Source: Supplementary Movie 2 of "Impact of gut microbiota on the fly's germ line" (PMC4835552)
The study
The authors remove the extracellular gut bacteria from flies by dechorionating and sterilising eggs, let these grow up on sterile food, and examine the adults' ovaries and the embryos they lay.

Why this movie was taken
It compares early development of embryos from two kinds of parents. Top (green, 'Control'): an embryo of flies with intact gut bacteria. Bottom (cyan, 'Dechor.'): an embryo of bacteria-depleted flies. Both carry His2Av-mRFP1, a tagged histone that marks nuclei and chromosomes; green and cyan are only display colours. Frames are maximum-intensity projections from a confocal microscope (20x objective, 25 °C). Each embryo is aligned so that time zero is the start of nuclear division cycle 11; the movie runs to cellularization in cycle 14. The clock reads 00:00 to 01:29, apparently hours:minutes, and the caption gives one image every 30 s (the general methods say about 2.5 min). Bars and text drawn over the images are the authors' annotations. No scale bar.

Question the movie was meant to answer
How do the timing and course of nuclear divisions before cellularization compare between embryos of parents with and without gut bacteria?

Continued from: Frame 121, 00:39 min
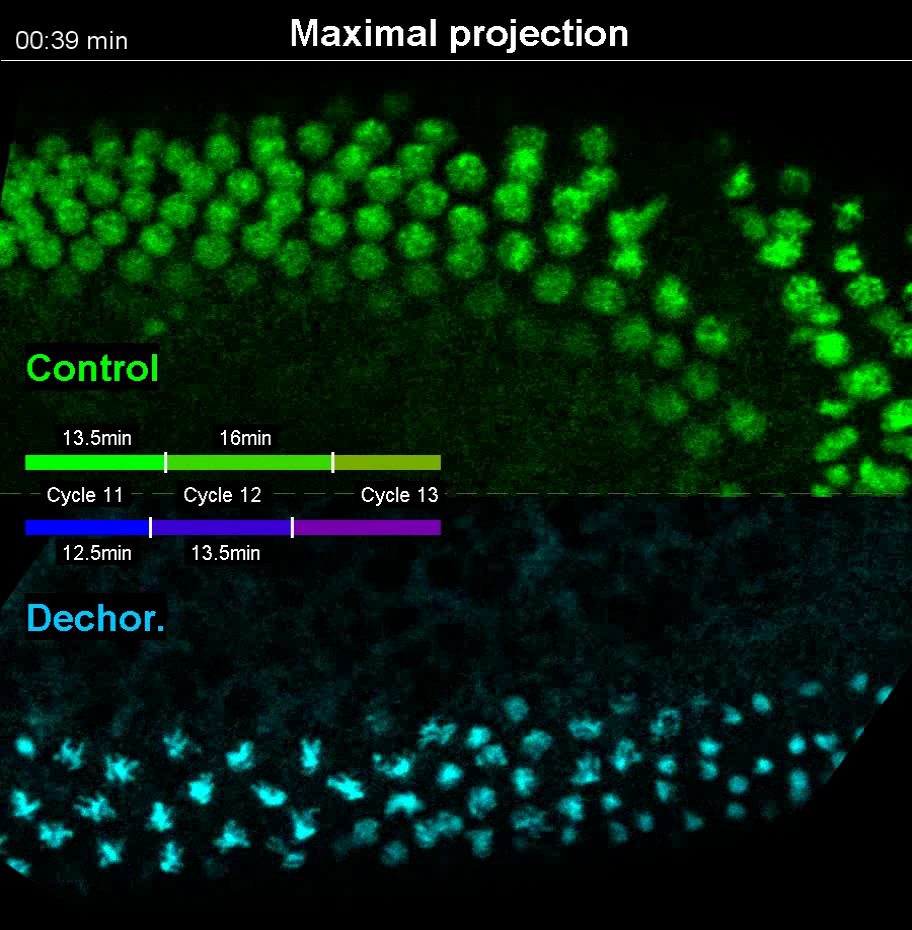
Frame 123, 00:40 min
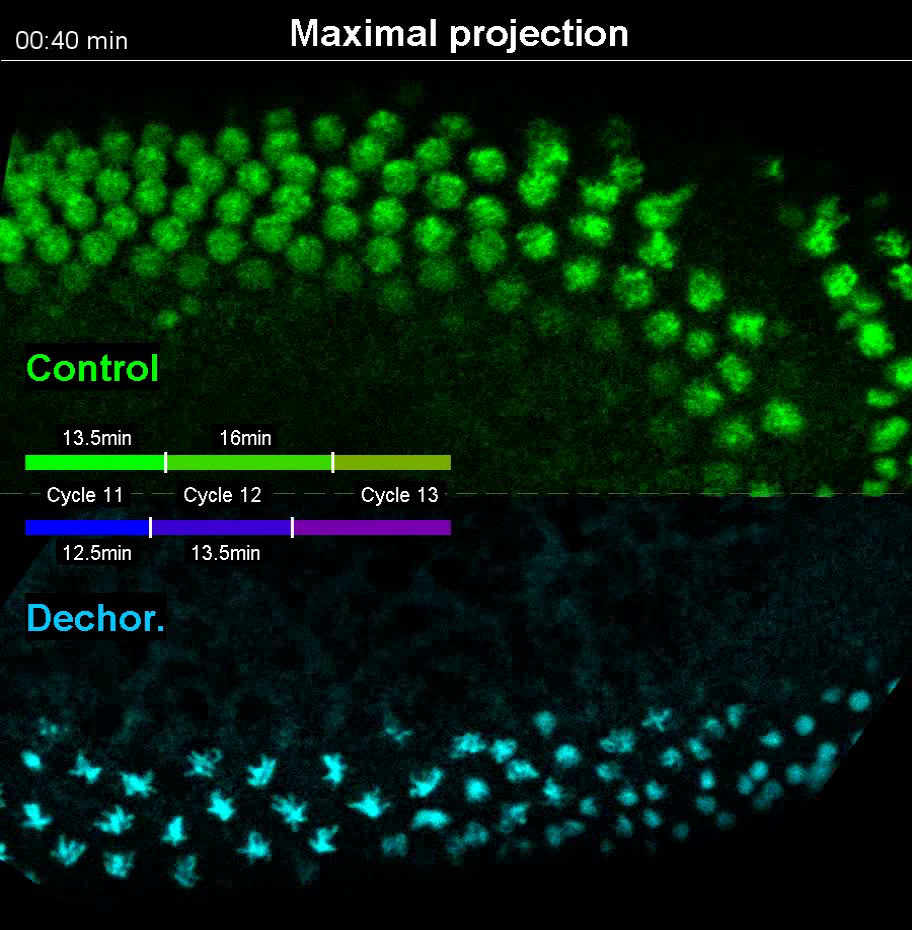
The control's mitosis 13 wave has now crossed to the lagging side of the gap. Nuclei there that were nearly smooth become coarse, brighter and irregular as chromosomes condense, while those farther back stay in interphase. The tailed chromatin body keeps its shape, and the brightest round nucleus toward the pole stays smooth, so both remain out of step with condensing neighbours.

In the bacteria-depleted embryo, lagging chromosomes grow more star-like, with arms projecting from a compact centre, yet no sets separate. They have been clearly condensed for about 4 to 5 minutes. Mitosis itself lasts about 3 minutes in cycles 10 to 12 and 5 in cycle 13 in other embryos [PMC3813724], so this is not yet a convincing arrest; the late start is the striking feature. The elongated chromatin body remains unresolved. At the leading end, daughters become rounder and larger, consistent with re-forming nuclei entering cycle 14.

Both nuclear layers move toward the leading pole, farthest near it, so neighbours spread apart. Because both embryos do this, the flow probably follows their mitotic waves, as in other syncytial embryos, where nuclei shift together along the long axis after the metaphase and anaphase fronts [PMC3813724].

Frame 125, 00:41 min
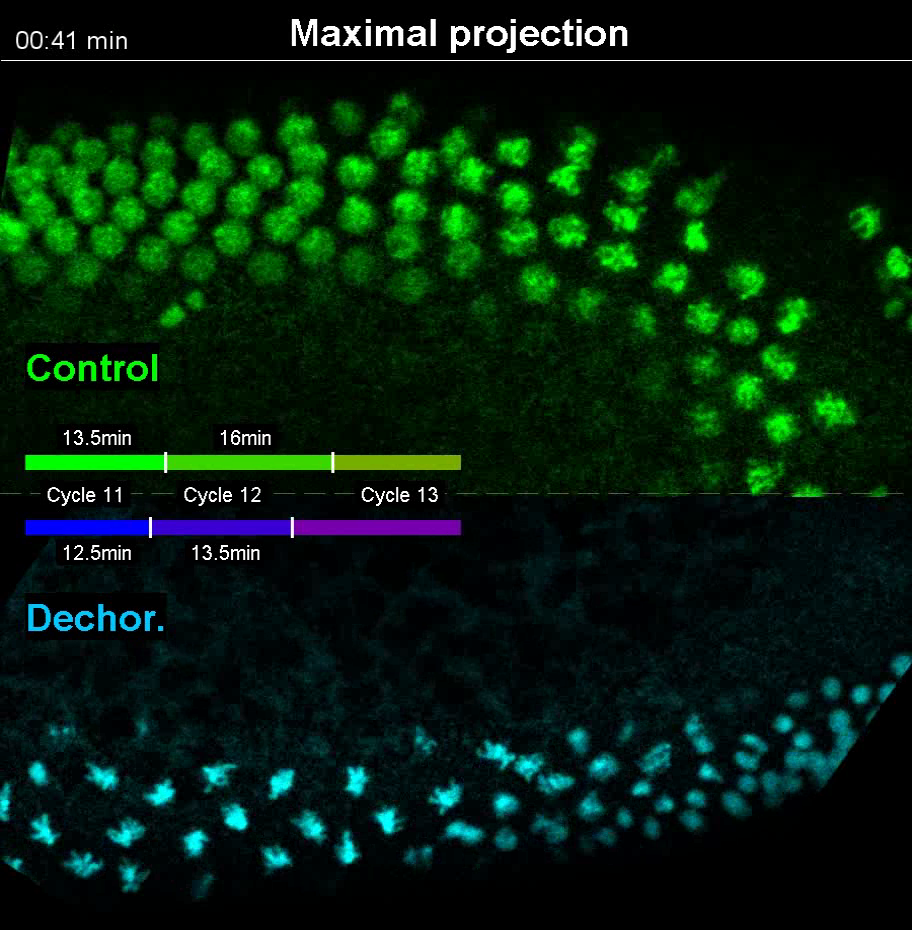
The control's mitosis 13 wave keeps moving toward the lagging end, recruiting nuclei that were smooth a minute ago. Those on the lagging side of the gap resolve from coarse grains into irregular, thread-like chromosome masses, while nuclei several rows farther back begin to turn uneven. No plates or separating sets follow yet, so the front is probably in late prophase to prometaphase. The tailed chromatin body still keeps its shape. Continuing flow carries most of the small bright nuclei out of view, so their identity may stay unresolved.

In the bacteria-depleted embryo, several lagging chromosome masses pull in their arms and become more compact, possibly congressing toward metaphase, although none visibly separates. The delay therefore continues, but a permanent arrest is not shown. Near the boundary, one star-like mass narrows into a bar, probably aligning, while the elongated body persists. Toward the leading pole, daughter nuclei keep swelling and their His2Av dims, consistent with chromatin decondensing as nuclei re-form for cycle 14.

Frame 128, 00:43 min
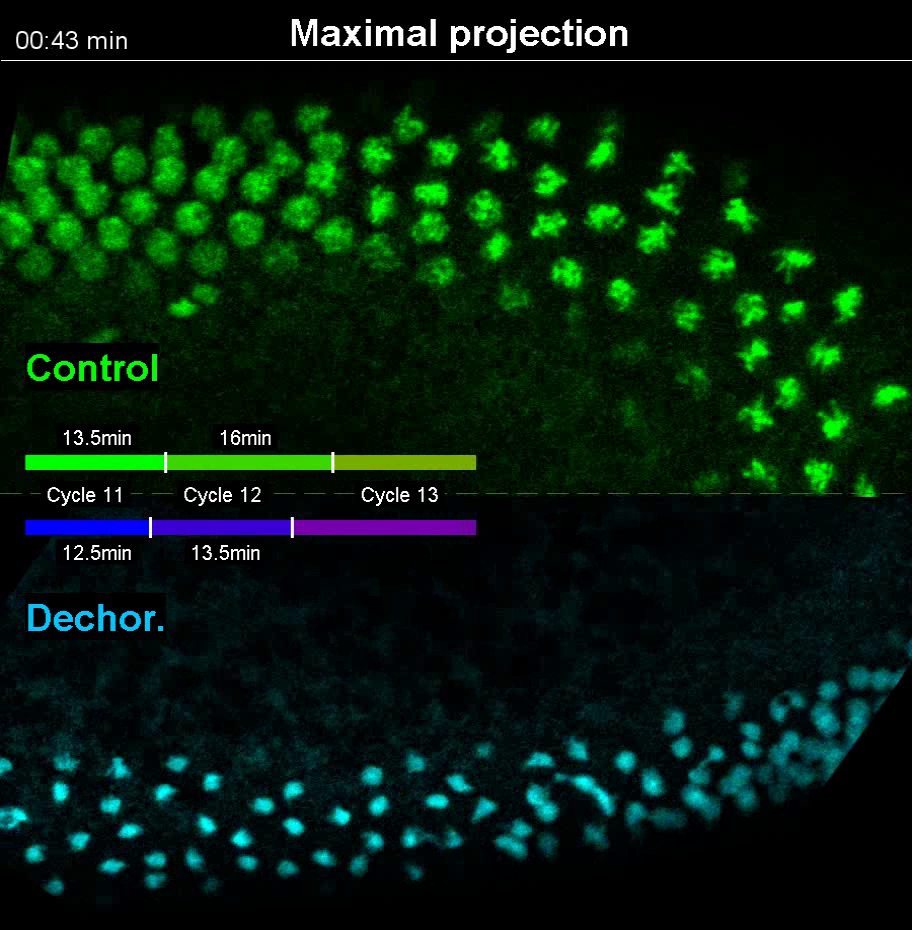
The bacteria-depleted embryo's lagging half finally divides, at least a full mitosis behind its leading half. Star-like chromosome masses, condensed for about 6 minutes, give way in about 1.5 minutes to roughly twice as many small, compact daughter sets. Separation begins near the boundary at about 42 minutes and spreads toward the lagging end, so a mitotic wave still crosses this domain. Anaphase probably began once the spindle checkpoint was satisfied and APC/C released sister cohesion, so most of these spindles work, though about 30 minutes after the previous division here. Near the boundary, however, long, curved chromatin still links masses, possibly as anaphase bridges. Leading nuclei stay round and dim, consistent with interphase 14.

Control chromosomes nearest the pole tighten into branched, compact masses, while condensation recruits more nuclei toward the lagging end; none visibly separates yet. The tailed chromatin body fades as its neighbours brighten. It may be sinking into the interior, as damaged nuclei do in other embryos, but could also be leaving the imaged depth.

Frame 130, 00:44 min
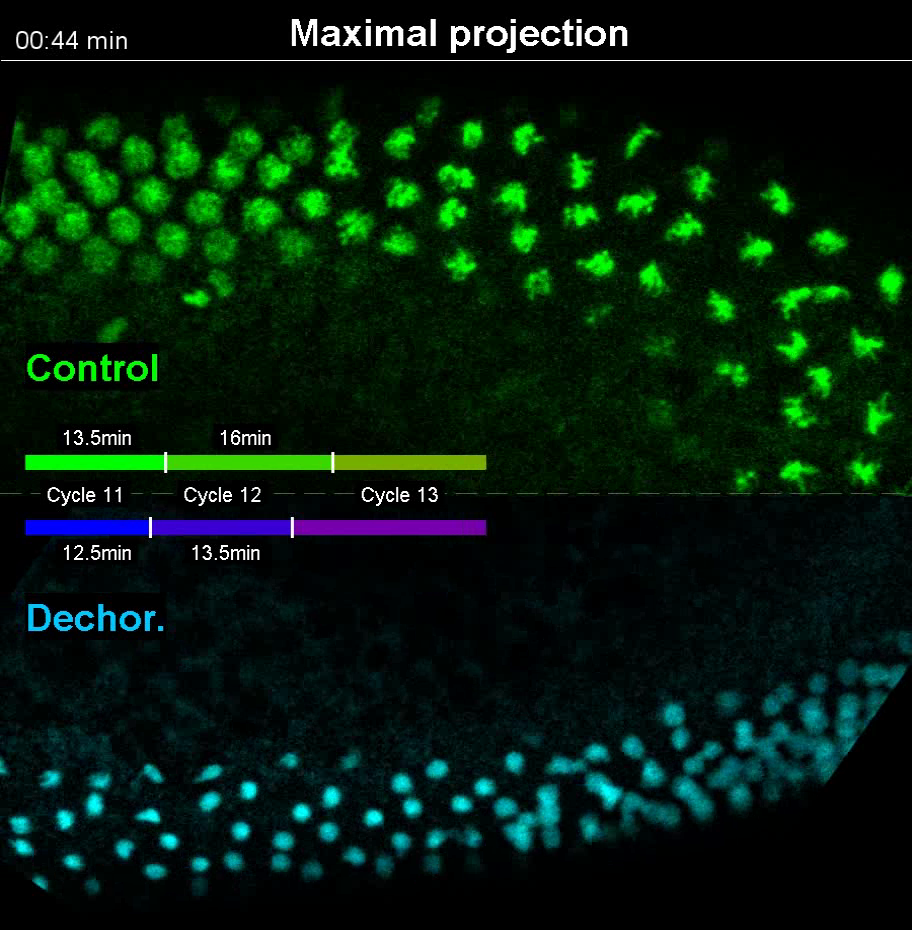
The bacteria-depleted embryo's lagging half is leaving mitosis. Most daughter chromosome sets have rounded into smooth, compact bodies, and those nearest the boundary are larger and dimmer, probably because nuclear envelopes are re-forming and chromatin is loosening. Farthest from the boundary, sets are only now rounding up and several remain elongated, so exit follows the same wave as separation. Near the boundary, one pair still shows a faint link and the long, curved body shortens without becoming two clean daughters, so some divisions there probably remain faulty. The lagging field shifts toward the boundary while leading interphase nuclei barely move, crowding nuclei between them. This fits flow tied to recent mitosis.

Control chromosomes tighten from stars into branched, sometimes bar-like masses, suggesting congression toward metaphase, and condensation advances farther back. None convincingly separates: two elongated masses touching near the pole were already distinct nuclei, brought together by uneven movement or overlap.

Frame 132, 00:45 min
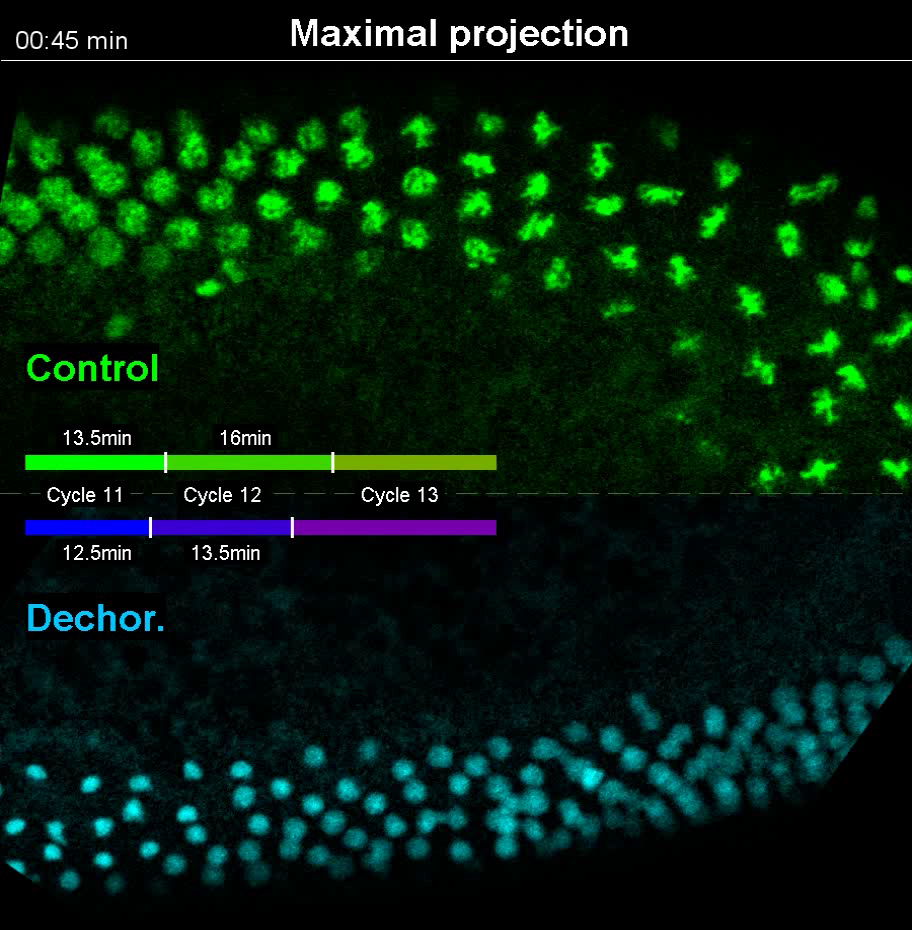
The control embryo begins anaphase of mitosis 13 at the leading end of its visible layer; the polar group that condensed first has already been carried out of view. Two compact chromosome masses near the pole each give way to a pair of small masses, the first within about 30 seconds and the second by 45 minutes, consistent with APC/C releasing sister cohesion. One came from the two touching bodies, which supports reading them as separate nuclei. Just behind, bar-like masses suggest aligned plates, then come stars and, at the lagging end, increasingly grainy chromatin, so condensation now reaches almost the whole visible layer. Control chromosomes also spend several minutes condensed before separating, as the depleted embryo's lagging half did, so that half's late start, not a longer mitosis, is the clearer difference.

That lagging half continues leaving mitosis: daughters become rounder, larger and dimmer, probably as envelopes re-form and nuclei import protein, with the farthest still the most compact. They keep drifting toward the boundary, where one bright body stays condensed among overlapping nuclei, probably a division product that failed to decondense.

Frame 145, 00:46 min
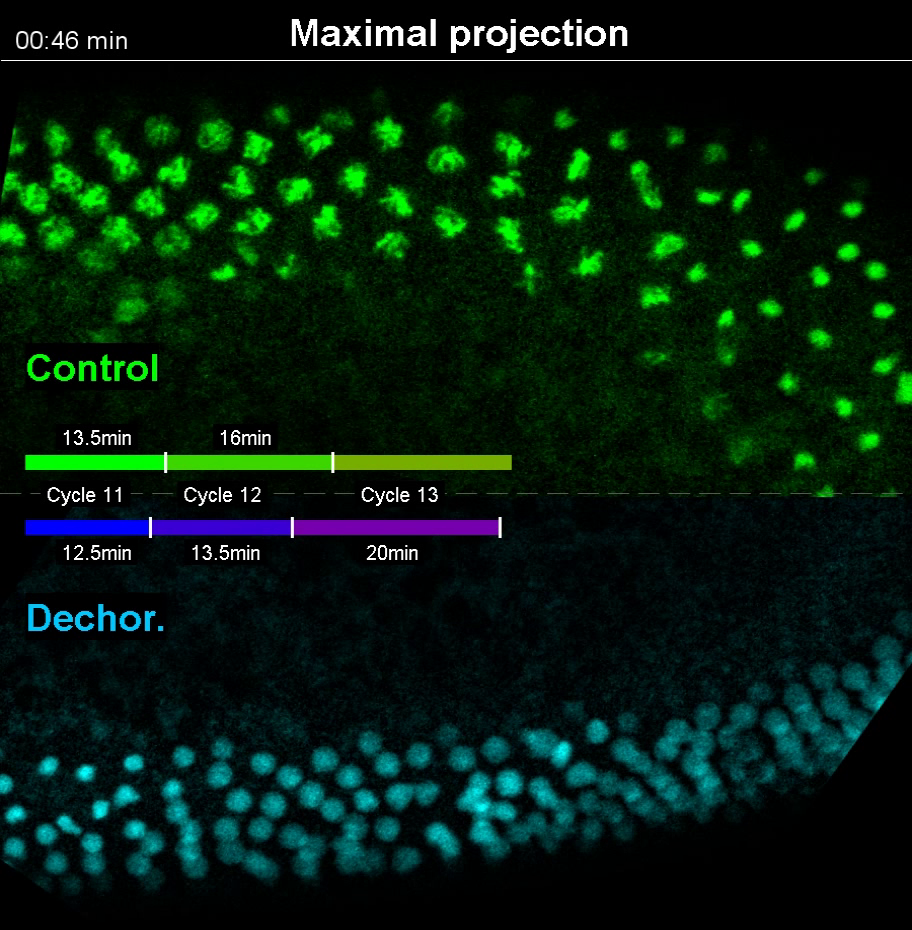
The control's anaphase wave sweeps through most of the polar half in about a minute. Bar-like and branched chromosome masses give way to small, compact daughter sets, with a few farther from the pole separating slightly later, as expected when APC/C activation follows the Cdk1 wave. One large mass near the pole remains undivided, perhaps a late division. At the lagging end, even the grainiest nuclei now contain condensed, clumped chromosomes, so prometaphase extends almost throughout the visible layer.

In the bacteria-depleted embryo, lagging daughters swell, dim and smooth further as interphase resumes. The persistent bright body and its neighbours reverse direction, drifting back toward the lagging end, which suggests recoil after the earlier crowding. The authors now end cycle 13 at 20 minutes, but this matches the lagging half's exit; the leading half divided about six minutes earlier. If my count is right, the lagging half has only completed mitosis 12, so one duration hides the asynchrony.

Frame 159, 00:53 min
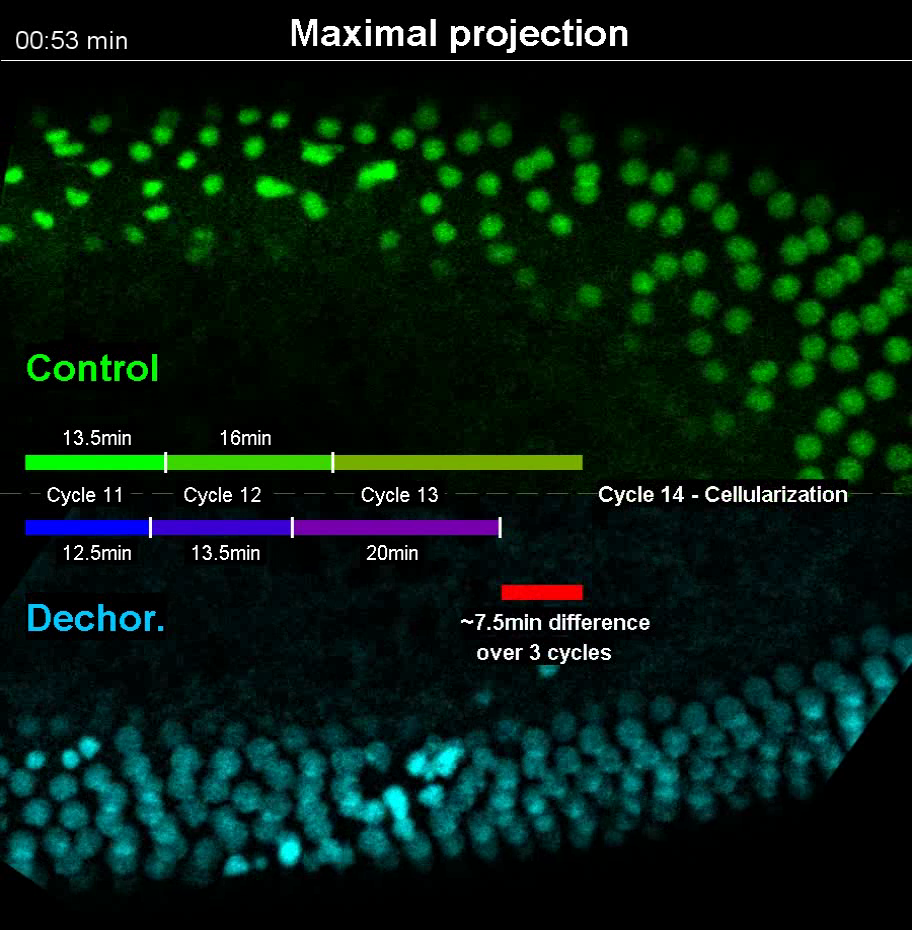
The control embryo finishes mitosis 13 with an anaphase wave that takes about 6 to 7 minutes to travel from pole to lagging end. Star-like chromosome masses at the lagging end give way to small daughter sets around 51 to 52 minutes, while polar daughters are already round, swollen and dimmer, as expected in early interphase 14. Several large, bright masses remain undivided among the separated sets, one ring-like before it compacts; these are probably late or failed divisions, though touching daughters could look similar. Chromosome errors therefore seem not to be unique to the depleted embryo.

In that embryo, nuclei keep swelling into a crowded interphase layer that drifts toward the lagging end. Bright, clumped bodies near the boundary and edge stand out more, probably damaged nuclei whose chromatin stays compact.

The annotated 7.5-minute difference compares when each embryo's lagging region exits mitosis. By my count those are mitosis 13 in the control but 12 in the depleted embryo, so it does not cleanly show faster cycling.

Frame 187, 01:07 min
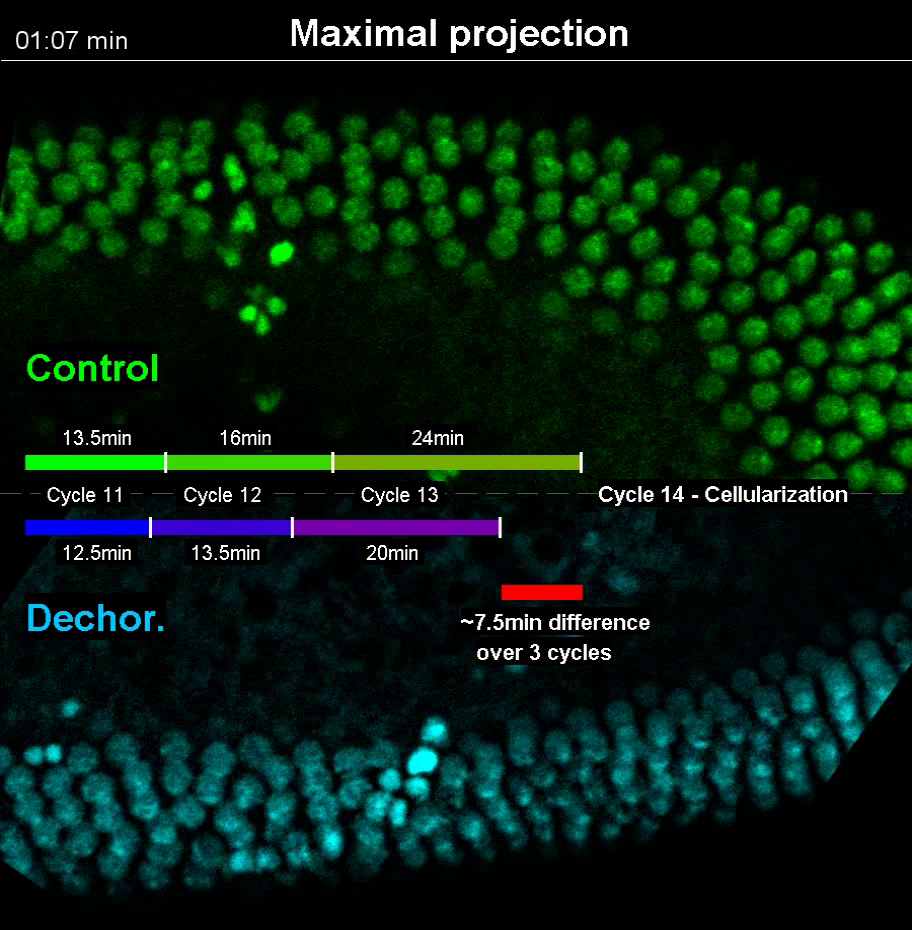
The control embryo settles into interphase 14 and begins to expel some of the nuclei that divided badly. Its lagging daughters round up, swell and dim to match the polar ones, with no new mitosis, and His2Av then gathers into brighter patches within many nuclei, probably heterochromatin consolidating as the cycle lengthens. The bright masses left from mitosis 13 never decondense. They cluster and, from about 60 minutes, several drop out of the cortical layer toward the interior, some as groups of compact bodies, while others stay among the cortical nuclei. This resembles nuclear fallout, in which Chk2-dependent centrosome inactivation releases damaged nuclei in other embryos, and favours failed over merely late division.

In the depleted embryo, bright bodies persist at the boundary, with a few shifting inward. Leading nuclei are small, crowded and increasingly spotted; lagging ones are about a fifth wider and their neighbours some 15% farther apart, in line with the extra mitosis seen in the leading half. Yet the lagging nuclei match the control's interphase 14 nuclei in width and spacing, if both images share a scale. Their failure to redivide some 24 minutes after mitosis may therefore simply mean that they have reached the density at which division normally stops, whichever number that mitosis carries. Membrane ingrowth cannot be judged from a histone marker.

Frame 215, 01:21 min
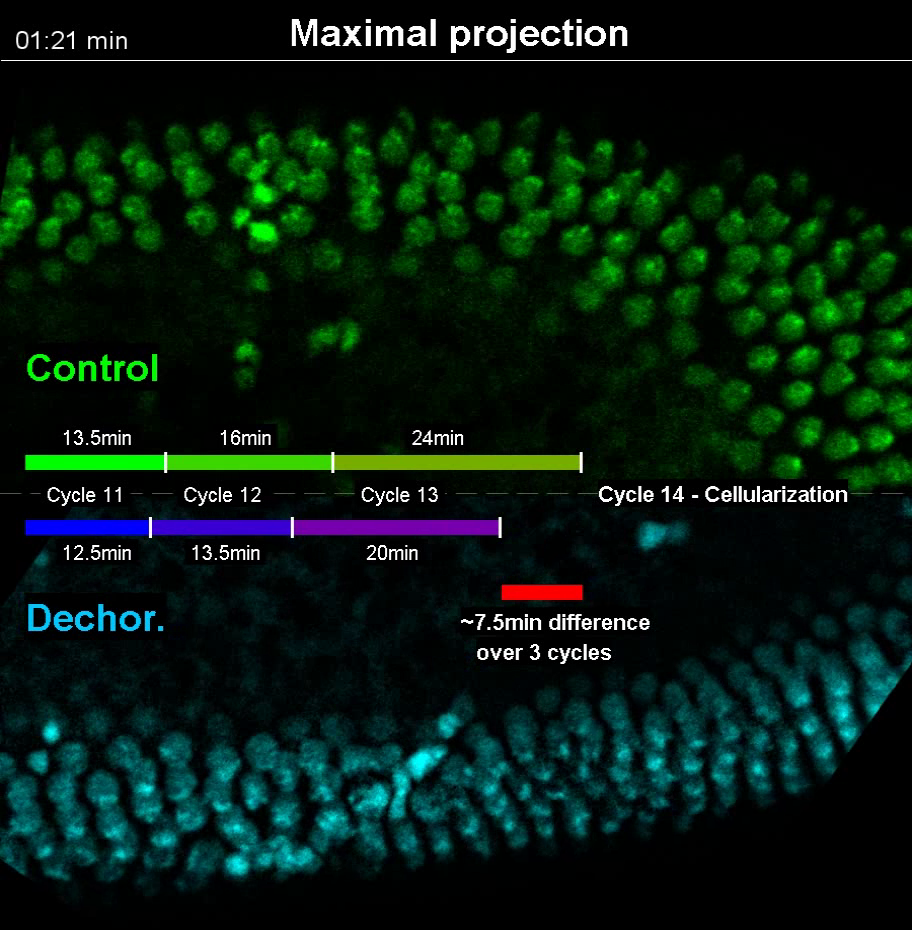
Both embryos hold interphase 14 or its equivalent, and their nuclei remodel rather than divide. In the control, the even His2Av resolves over about 14 minutes into a brighter patch within many nuclei, often toward the embryo surface, as some outlines become less round. This fits pericentromeric heterochromatin gathering apically, as known in other cycle 14 embryos. Some bright masses drift farther through the interior, but others remain in the cortical layer, so fallout is only partial.

In the depleted embryo, boundary bodies change from separate beads into a stretched string reaching inward, perhaps squeezed by crowding or ingrowing membrane. A lone interior body wanders, possibly a fallen or yolk nucleus. The lagging nuclei remain larger and more widely spaced than the leading ones and have not redivided more than 35 minutes after mitosis. Because they are no sparser than the control's, a normal nuclear-to-cytoplasmic ratio could be enough to end their divisions, and no damage arrest need be invoked. The movie cannot say whether this half stopped one division early or the leading half made one more than usual.

